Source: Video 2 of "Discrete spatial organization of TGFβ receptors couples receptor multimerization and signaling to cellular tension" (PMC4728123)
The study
The authors image fluorescently tagged TGFβ receptors and integrins at the adherent surface of cultured cells, and use drugs and substrates of different stiffness to test whether cellular tension affects the receptors.

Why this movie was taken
It is part of the experiments that lower cellular tension with a drug. Live ATDC5 cells (mouse chondroprogenitors) express mEmerald-tagged TβRII and mCherry-tagged integrin α2 and are treated with Y27632, an inhibitor of ROCK, a kinase needed for actomyosin contraction (10 µM in the methods). Only the integrin α2-mCherry channel is shown here, in greyscale; brighter means more tagged integrin, which the authors use to mark focal adhesions. Single panel. Imaging is probably TIRF, which shows a thin layer at the glass, but the caption does not say. The movie covers 45 min in 91 frames (about 30 s apart, calculated), played at 7 fps. No clock is printed, and the frame at which the drug was added is not given. Scale bar 25 µm.

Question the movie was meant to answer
Does the distribution of integrin α2 at the cell surface change during ROCK inhibitor treatment, and if so, when and where?

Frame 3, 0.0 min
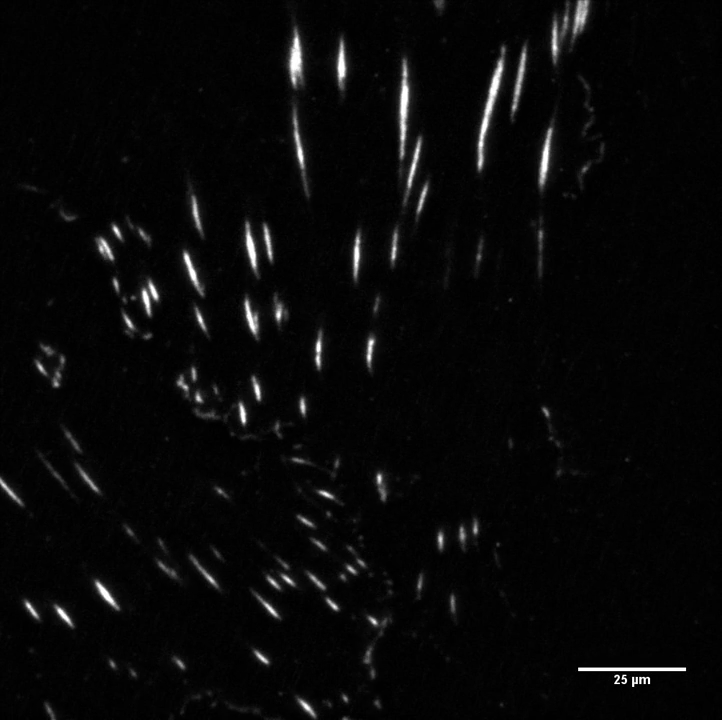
These chondroprogenitors grip their substrate through focal adhesions. In these structures, integrin α2, which pairs with β1 to form a collagen receptor, spans the membrane and links through adaptors such as talin and vinculin to actin stress fibres. From other work, ROCK keeps myosin II active, both by phosphorylating its light chain and by restraining the phosphatase that would switch it off. The resulting pull stretches adhesion proteins, recruits more of them and lets adhesions grow along the fibre. Y27632 removes that drive, so the experiment asks whether integrin α2 stays clustered once tension falls.

At this point the adhesions look mature and loaded. Integrin α2 is packed into bright, tapered streaks, many 5–10 µm long and the largest nearly 30 µm, with little signal between them. Neighbouring streaks run parallel, and the lower-left group lies at a different angle from the upper group, so there are probably at least two cells or contractile domains, each pulling along its own axis. Actin is not shown, so the stress fibres are inferred. Thin, wavy integrin lines and small clusters probably mark cell margins or cell–cell borders, where less force may act. This suits a cell before the drug, or before it has taken effect; the frame cannot say which.

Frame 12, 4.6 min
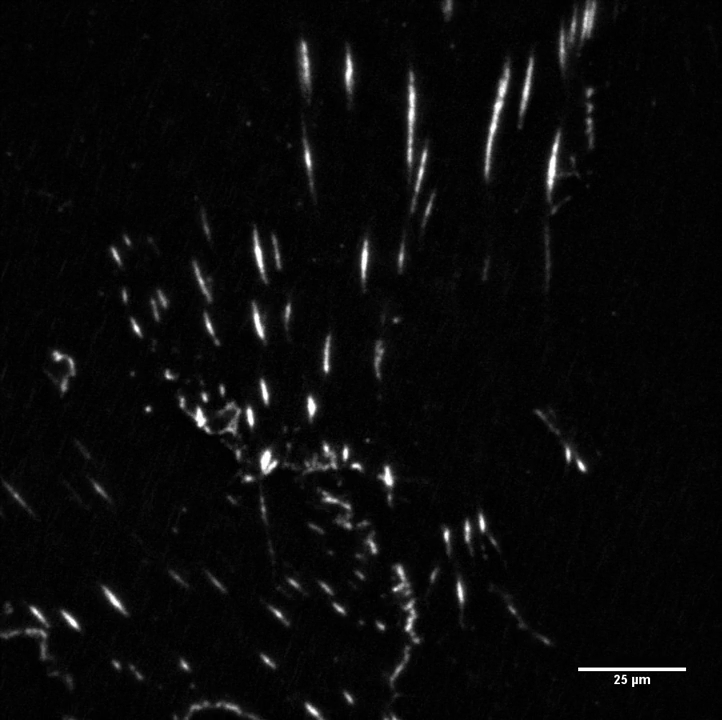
The cells are now remodelling their adhesions unevenly, losing weaker ones while building new integrin α2 structures at their margins. Through the interval, many streaks in the lower cell thin, dim or vanish, as do those in the upper cell's left cluster. The long adhesions at the top keep their shape and alignment, mostly with about 80% or more of their signal, though the leftmost pair there has lost 40–50%. From about 2 min, a compact new adhesion appears at the upper cell's lower margin and brightens. By 4 min, the wavy integrin lines along this and neighbouring edges have grown into bright, ruffled bands dotted with short clusters, and the margin has pushed out a few micrometres there. Similar bands line the lower cell's right and lower-left edges by 4.6 min.

This fits early ROCK inhibition: as myosin pull falls, lightly loaded adhesions disassemble, while Rac-driven actin assembly, no longer opposed by contraction, probably drives protrusion and small new adhesions. Large plaques may simply take longer to come apart. Ordinary edge activity, or membrane settling closer to the glass, could also brighten the margins, and without the drug time the cause remains provisional.

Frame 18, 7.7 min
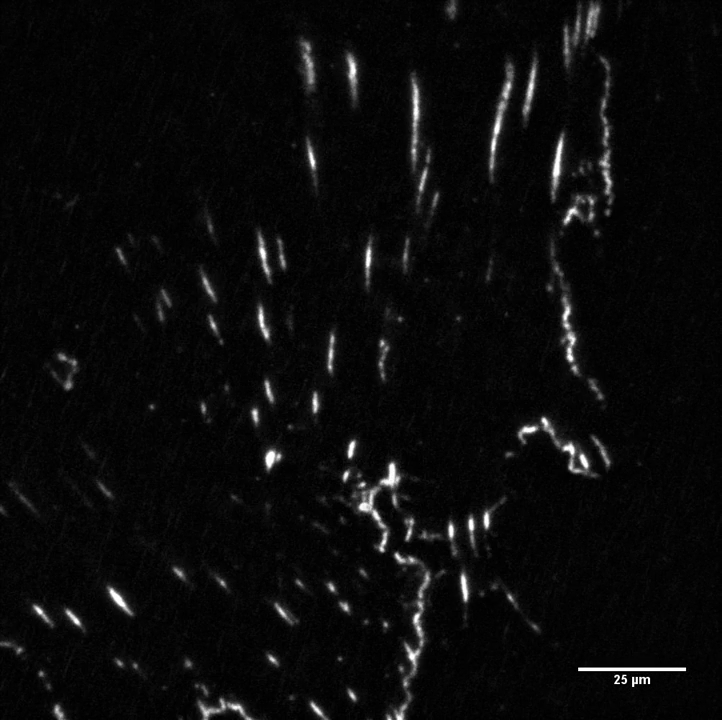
The cells are spreading from their margins while most central adhesions hold on, so integrin α2 is shifting towards the edges. Along the upper cell's right side, a faint, fairly straight edge becomes a bright, wavy band: a straight streak appears near its lower end by about 5.6 min, then the band fills in and ruffles by 7.7 min. The beaded line above it lengthens and moves outward, and the lower cell's right margin also advances a few micrometres. Not every ruffle lasts, as those at the upper cell's lower-left margin mostly disperse.

Straight or concave edges between anchors are typical of cells under tension. Their change into wavy, advancing fronts strengthens the case for ROCK inhibition, with branched actin probably driving protrusion and new integrin contacts forming behind it. Meanwhile, several small left-hand streaks fade and one large upper adhesion becomes dimmer and patchy, but most large plaques keep their shape and alignment, so tension or slow-turnover links probably remain there.

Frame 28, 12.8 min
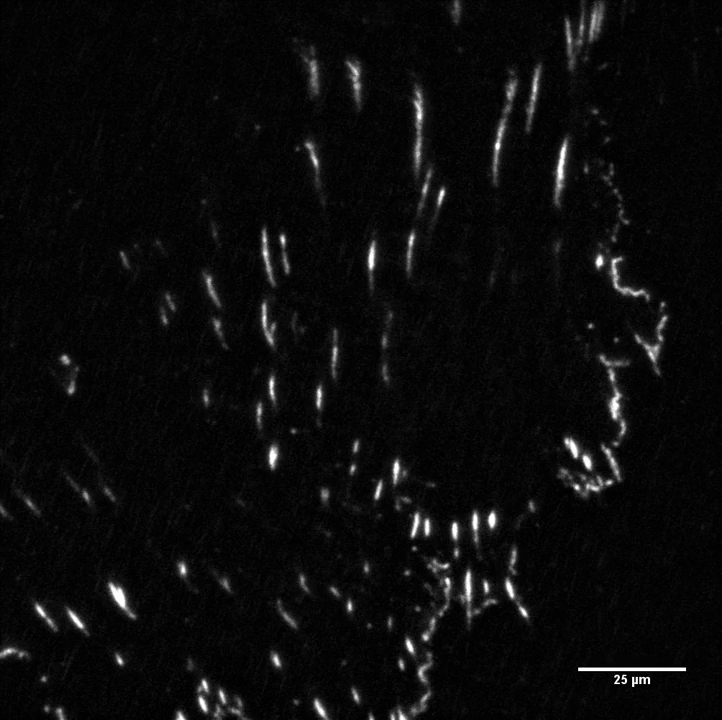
The upper cell is spreading faster along its right side and anchoring new ground with integrin α2. The wavy edge creeps outward until about 10 min, then breaks into lobes. By 11.3–11.8 min faint integrin patches appear well beyond it, one brightening into a wedge by 12.8 min, about 16 µm past where the edge lay at 10.7 min. A jump like that suggests membrane extended above the glass before touching down; in the companion TβRII channel of the same cells, too, the first patches are separate from the edge.

At the lower right corner, the ruffled band moves downward while two or three compact adhesions stay put behind it. This division of labour fits the wavy lines being moving cell fronts: transient contacts form at the edge, and a few stabilise, probably where actin bundles engage them. Along the lower margin, three short streaks become a parallel row of five, so some pull or bundle guidance probably remains.

The beaded line at the upper right disperses into dots. Most central plaques persist, some thinner or patchier, so integrin α2 is being redistributed more than lost.

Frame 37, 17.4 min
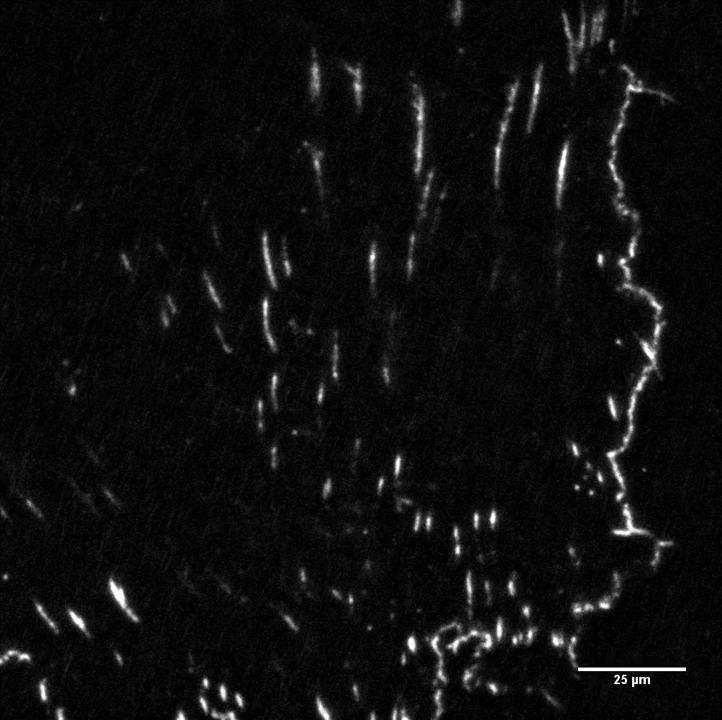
The upper cell is now advancing along nearly its whole right and lower margin, filling the concave gap between its lower-right corner and the lower cell. Integrin patches appear beyond that corner at about 13.8 min, and the front ends up roughly 25 µm further down. On the right, the edge catches up with the wedge that had jumped ahead, and the dots above merge into an almost continuous line by about 16.4 min. So the earlier dispersal of the beaded line was a reorganisation, not a lasting loss.

A streak within the right-hand band stays put as the front moves past it, while the two compact corner adhesions shrink to dots. The row behind the lower front stays short, and new contacts there are also small. This fits protrusion with too little myosin pull to mature contacts, though their youth could also explain it.

Several central plaques dim, and the largest persist with roughly half of their starting signal. A lower-left one is as bright as at the start, so bleaching alone is unlikely.

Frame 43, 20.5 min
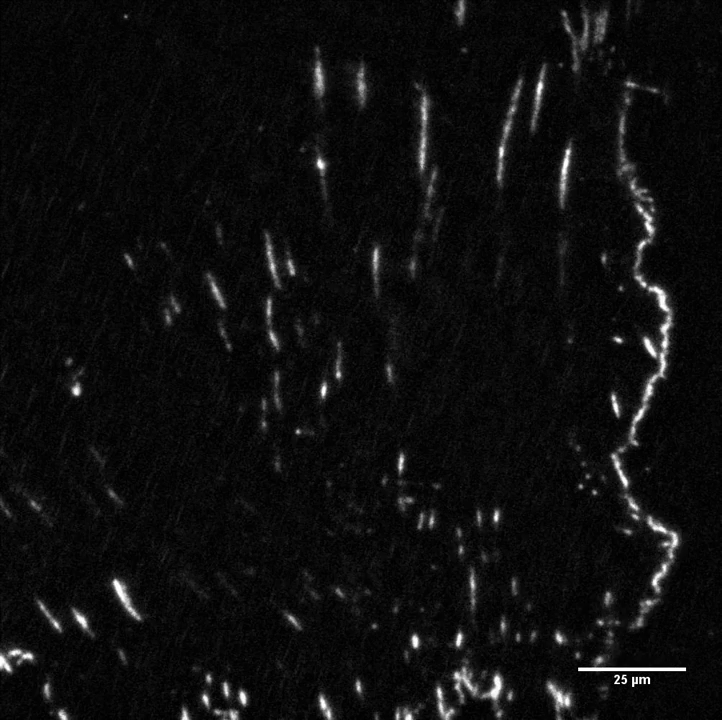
The upper cell is consolidating its lower-right corner: isolated integrin patches ahead of the old front join into one continuous margin by about 18.9 min, which then advances as a convex lobe, up to 10–15 µm beyond the edge of 17.4 min. This supports the idea that membrane reaches ahead and touches down before the edge fills in. The abandoned front segment briefly becomes a short streak, then breaks into dots, so most contacts it leaves are probably nascent ones that disassemble without enough tension to mature.

Advance remains local. The upper right bulges about 4 µm and the lower front moves down roughly 10 µm, yet the notch between the right-hand lobes hardly moves, perhaps held by an anchor or residual cortical tension. Two short streaks on the right and several compact lower adhesions stay put, showing that some contacts do stabilise.

Inside, several small adhesions behind the lower front dim or vanish, while the largest plaques largely persist. Reduced contractility therefore seems partial, or those plaques turn over slowly.

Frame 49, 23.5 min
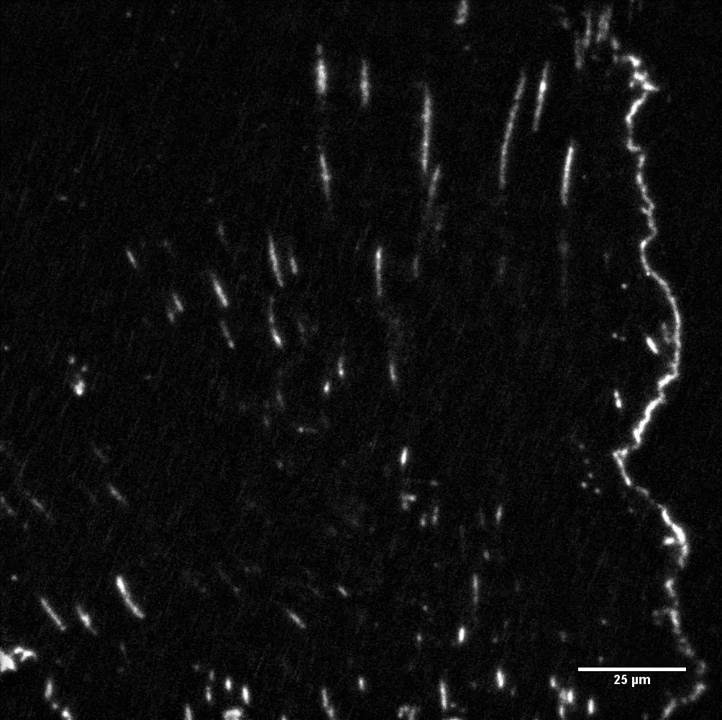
The upper cell keeps spreading, and its lower-right corner makes the largest gain: by 23.5 min the integrin-lined front has swung about 15 µm further out and curls towards the lower edge of the field. Between this lobe and the notch above, part of the margin fades from about 21.5 min and is re-lined by 23.5 min. Its contacts probably let go briefly, or the membrane lifted, before re-engaging. The notch itself still holds.

The right-hand lobe smooths into a convex arc, as expected if protrusion now meets little contractile resistance. Higher up, the margin reaches the tip of a thin sideways integrin line, probably a pre-existing extension that guided it.

The ruffled band at the lower front breaks up, leaving separate short adhesions, while small contacts behind it fade. Most large upper plaques persist, so turnover remains concentrated in young or small adhesions; low tension or immaturity could explain this.

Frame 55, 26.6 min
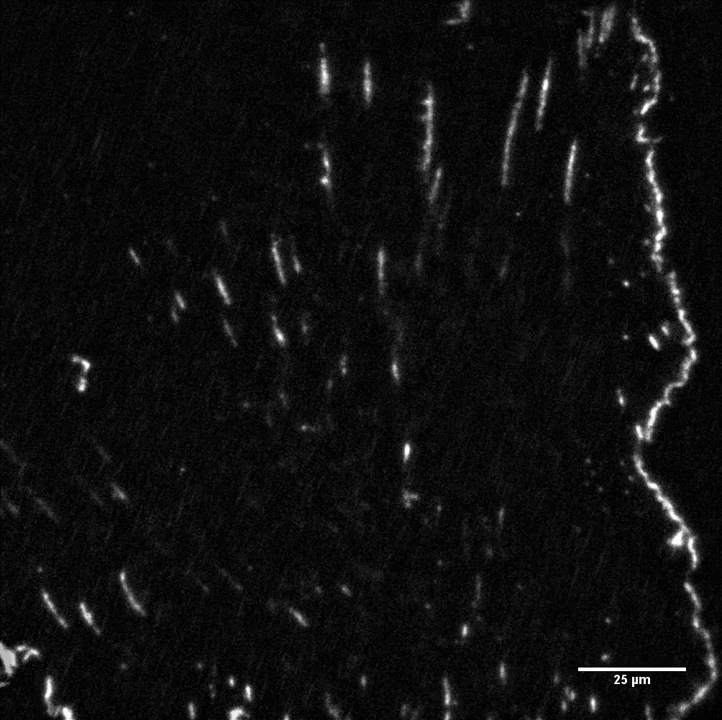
The upper cell is beginning to free the notch between its right-hand lobes, though its right side remains clearly concave there. Integrin α2 at the notch tip dims from about 24.5 min and is faint until 25.6 min, then the margin is re-lined and sits about 3 µm further out, with most of the move in the last minute. Loss before advance suggests that local attachment was restraining the edge and that protrusion took over once it let go, though membrane lifting off the glass could also dim it.

Elsewhere the front gains roughly 2–5 µm. On the lower lobe, a small spur thickens into a bright wedge that stays put as the edge passes it, so a young contact can still recruit integrin here. Most do not: several short adhesions behind the lower front and in the centre dim.

The large upper plaques persist, but two become more beaded, possibly beginning to fragment as tension falls.

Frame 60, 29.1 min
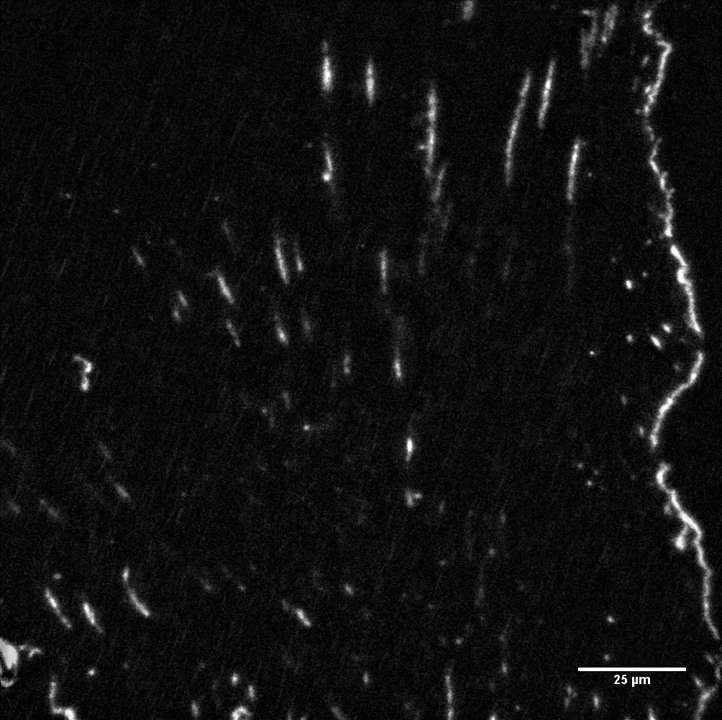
The upper cell is still working its right-hand notch loose, and contacts left behind the edge there are being dismantled. A short integrin α2 contact at the notch separates from the advancing margin by 27.1 min and dims. A gap then opens in the integrin line by about 27.6 min and persists as the edges on either side move roughly 1–3 µm outward. The margin is still concave by about 10 µm, so some restraint probably remains. A second gap at the lobe tip may be membrane lifting or contacts turning over.

Fate differs between young contacts. A streak behind the notch fades, while a dot behind the lobe above brightens and the lower wedge stays put as the edge moves about 2 µm past it. The lower lobe pushes out of the field, leaving broken integrin patches at its rear curve.

Small adhesions behind the lower front keep fading, yet the large upper plaques persist without clear further fragmentation, so that remains unproven.

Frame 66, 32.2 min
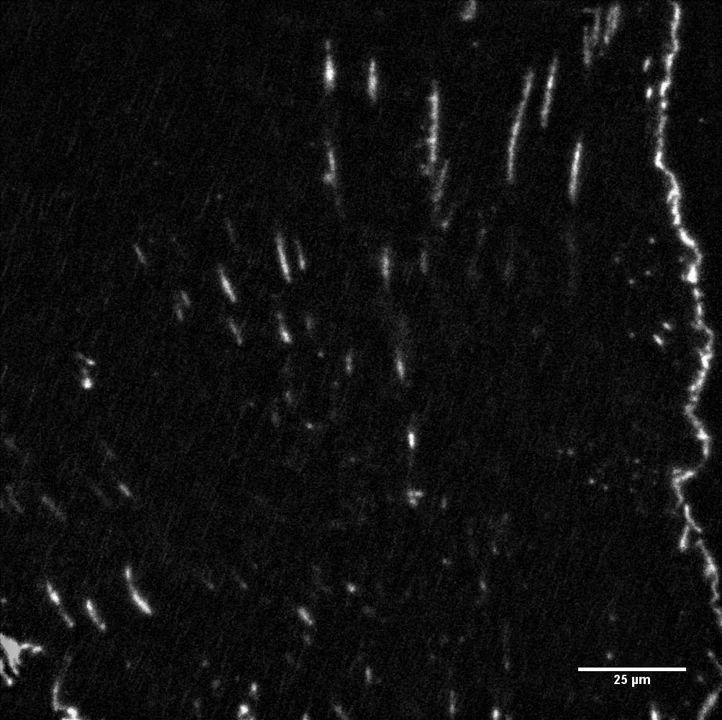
The upper cell has broken through its right-hand notch, with the new front emerging exactly where the integrin α2 line had opened. Within about 30 s, a faint integrin-lined edge appears some 7 µm out from the notch tip, then brightens and rounds into a small lobe that joins the lower margin by 32.2 min. That speed suggests membrane already extended above the glass touched down and then recruited integrin. The release is still partial: the upper notch retreats outward by about 8 µm, but a smaller indentation remains below the new lobe.

The gap at the neighbouring lobe tip also closes, and its smooth line becomes beaded, probably as the continuous rim resolves into discrete contacts. Higher up, the margin straightens and gains about 4 µm, leaving dots behind.

The dot I noted as brightening behind this lobe has since faded, so that gain was transient; a short streak nearby stays put, and the lower wedge thins. The large upper plaques still persist.

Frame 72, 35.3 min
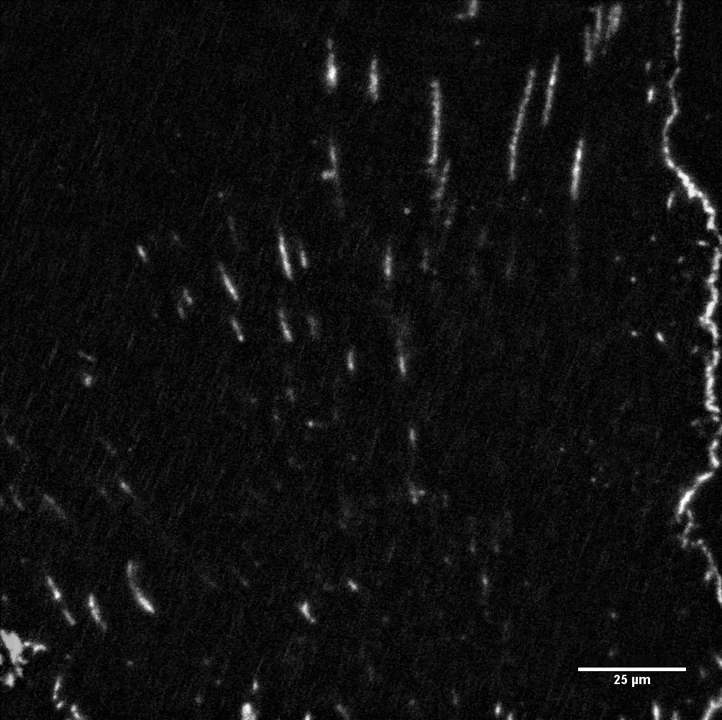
The upper cell is straightening its right side: lagging stretches of the front catch up by about 4–7 µm while parts already ahead gain only 1–2 µm. At the upper shoulder, the integrin α2 line bulges at 32.7 min and steps outward by 33.2 min. The bend it leaves behind becomes a hooked contact that pinches off and shortens to a compact streak with roughly half its integrin by 35.3 min. It stays put, so this piece of front is left attached and trimmed rather than carried forward; whether weak pull or simple youth keeps it small cannot be told here. The dip in the lobe below fills in more gradually.

The remaining indentation has not opened. Its upper flank has advanced downward by about 8 µm, while its lower flank slips back locally by up to 3 µm, so its base shifts along the margin rather than being released, perhaps because an anchor or residual cortical tension still holds the edge there.

Inside, a compact central adhesion fades noticeably after 33.8 min. An isolated integrin patch in the gap between the two cells also fades; it lies outside both groups of adhesions and may be a remnant or a process tip. The large upper plaques hold their shape and alignment, keeping loss concentrated in smaller contacts.

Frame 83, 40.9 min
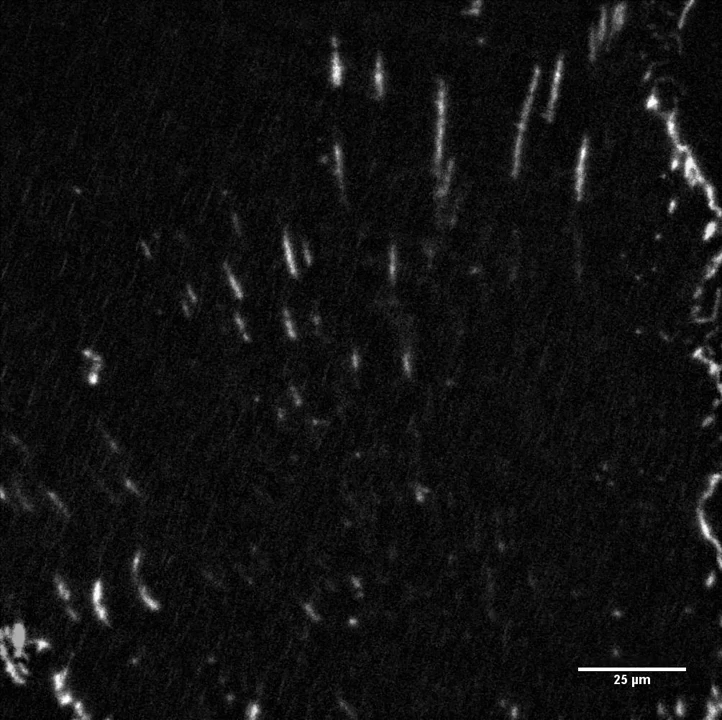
The upper cell's right side has switched from steady spreading to a stop–start edge that pulls back locally while its integrin α2 rim breaks into loops. The topmost margin loosens into thin loops from about 36.3 min, and the mid-right stretch follows by 37.3 min, opening into hollow outlines by 40.9 min. The inner side of the loops lies about 5–6 µm behind the old front, where thin integrin lines remain. In the companion TβRII channel of the same cells, the hollows are empty and the cell ends at their inner side. So membrane has retracted there, or lifted off the glass, leaving integrin-rich threads behind; residual contraction or a ruffle folding back could do this.

Between these regions the shoulder holds nearly still and gains compact, bright contacts. A wedge below it stays put from about 37.8 min, and a dot once behind the upper margin now ends the continuous line, probably acting as an anchor. The stubborn indentation smooths and moves outward only about 2 µm.

Small central contacts fade while the largest plaques persist. Yet one lower-left streak brightens as it curves, and compact contacts brighten along the lower cell's lower-left margin, so loss of smaller contacts is neither uniform nor one-way. The isolated patch between the cells also rebrightens, which says little about adhesions under load.

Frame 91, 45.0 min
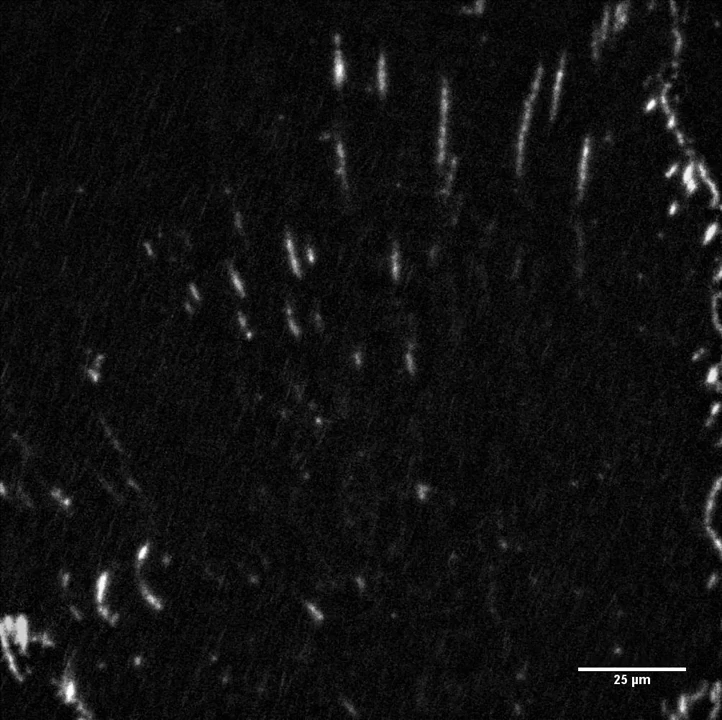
The upper cell re-extends its ruffled right margin and leaves more definite contacts behind it. At the mid-right, the inner edge advances about 5 µm back over the hollows, taking up the thin outer integrin α2 lines until a single rim remains by about 44 min, so the retraction was brief. Near the top, the loops resolve into a continuous line by 45 min, which bypasses the dot I called an anchor and leaves it as a separate short streak.

Along the shoulder, the thinning rim pulls clear of compact adhesions that stay put and become short streaks lying roughly across the edge. That orientation suggests actin bundles now engage them, so some young contacts do stabilise, though they remain only a few micrometres long.

The largest plaques persist, most with about half their starting brightness, while two lower-left streaks are now bowed into arcs. By the end, integrin α2 has been redistributed towards the cell edges rather than lost from adhesions altogether; without a drug time or control, ROCK inhibition remains only the probable cause.

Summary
Focal adhesions couple integrin α2 to contractile actin bundles, and from other work ROCK-driven myosin pull helps them grow and persist. At 0 min these chondroprogenitors hold long, aligned adhesions in two differently oriented groups; the companion TβRII channel of the same field shows that they belong to two cells. By 4.6 min smaller streaks are fading while integrin-lined margins ruffle and protrude. By 12.8 min the right front breaks into lobes, and new contacts appear about 16 µm beyond it. By 23.5 min a nearly continuous integrin rim lines the right side. It frees most of its notch by 32.2 min, pulls back locally by about 5–6 µm and breaks into loops around 40 min, then re-extends, and by 45 min has left short, compact adhesions behind it. The largest upper plaques last throughout, thinner and dimmer but still aligned. Plaques in both groups shift 8–10 µm together, probably stage drift, so slow edge gains of 1–2 µm are uncertain, but the spreading far exceeds this.

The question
Integrin α2 clearly changes distribution. Loss comes mainly in the first 20–25 min: adhesions at least 8 µm long at the start keep about 60% of their displayed signal at 12.8 min and 45–50% from 17 min on, while shorter ones keep about 36% at 12.8 min and 13% from 23.5 min on. So loss is selective but large plaques are not spared. Meanwhile integrin gathers at the advancing right margin from about 2–5 min, as a rim at 23.5 and 32.2 min and as short adhesions at 45 min; bright contacts also build along the lower cell's lower-left margin. Bleaching may contribute to dimming, and background noise grows about 2.5-fold, so the display was probably rescaled and dimming may be understated; neither explains new structures at new places. Whether ROCK inhibition causes this is answered only partly: drug timing, an untreated control and a tension readout are missing, and the right edge leaves the field late. This channel cannot show what TβRII does.

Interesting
1. Two lower-left adhesions bend. They are straight at 0 min, one is curved by 23.5 min, and both are arcs at 45 min, while a third beside them breaks up. Their bundles may have slackened or been pulled sideways by the changing margin nearby. The bending is clear, the cause a guess. Imaging F-actin with a vinculin tension sensor, then washing out the drug, would test it.

2. Large plaques outlast small ones. In U2OS cells, elongated adhesions survive Y27632 doses that cut traction by 50–80% but shrink to puncta after an hour at 10 µM (PMC3726642), so residual tension or slow loss could explain persistence here; age or collagen binding could too. I am confident of the pattern, not the mechanism. FRAP of α2, adhesion tracking by size, and myosin inhibition by blebbistatin would help separate these.

3. Integrin forms a thin, nearly continuous rim, sometimes appearing ahead of the old edge. It may mark membrane touching down before discrete adhesions form, or simply folded membrane near the glass. At 29.1 min the TβRII channel shows a detached patch beyond the notch just before integrin appears there, so I lean towards touchdown. A membrane marker, interference reflection and paxillin would test this, with Rac or Arp2/3 inhibition testing the protrusive drive.

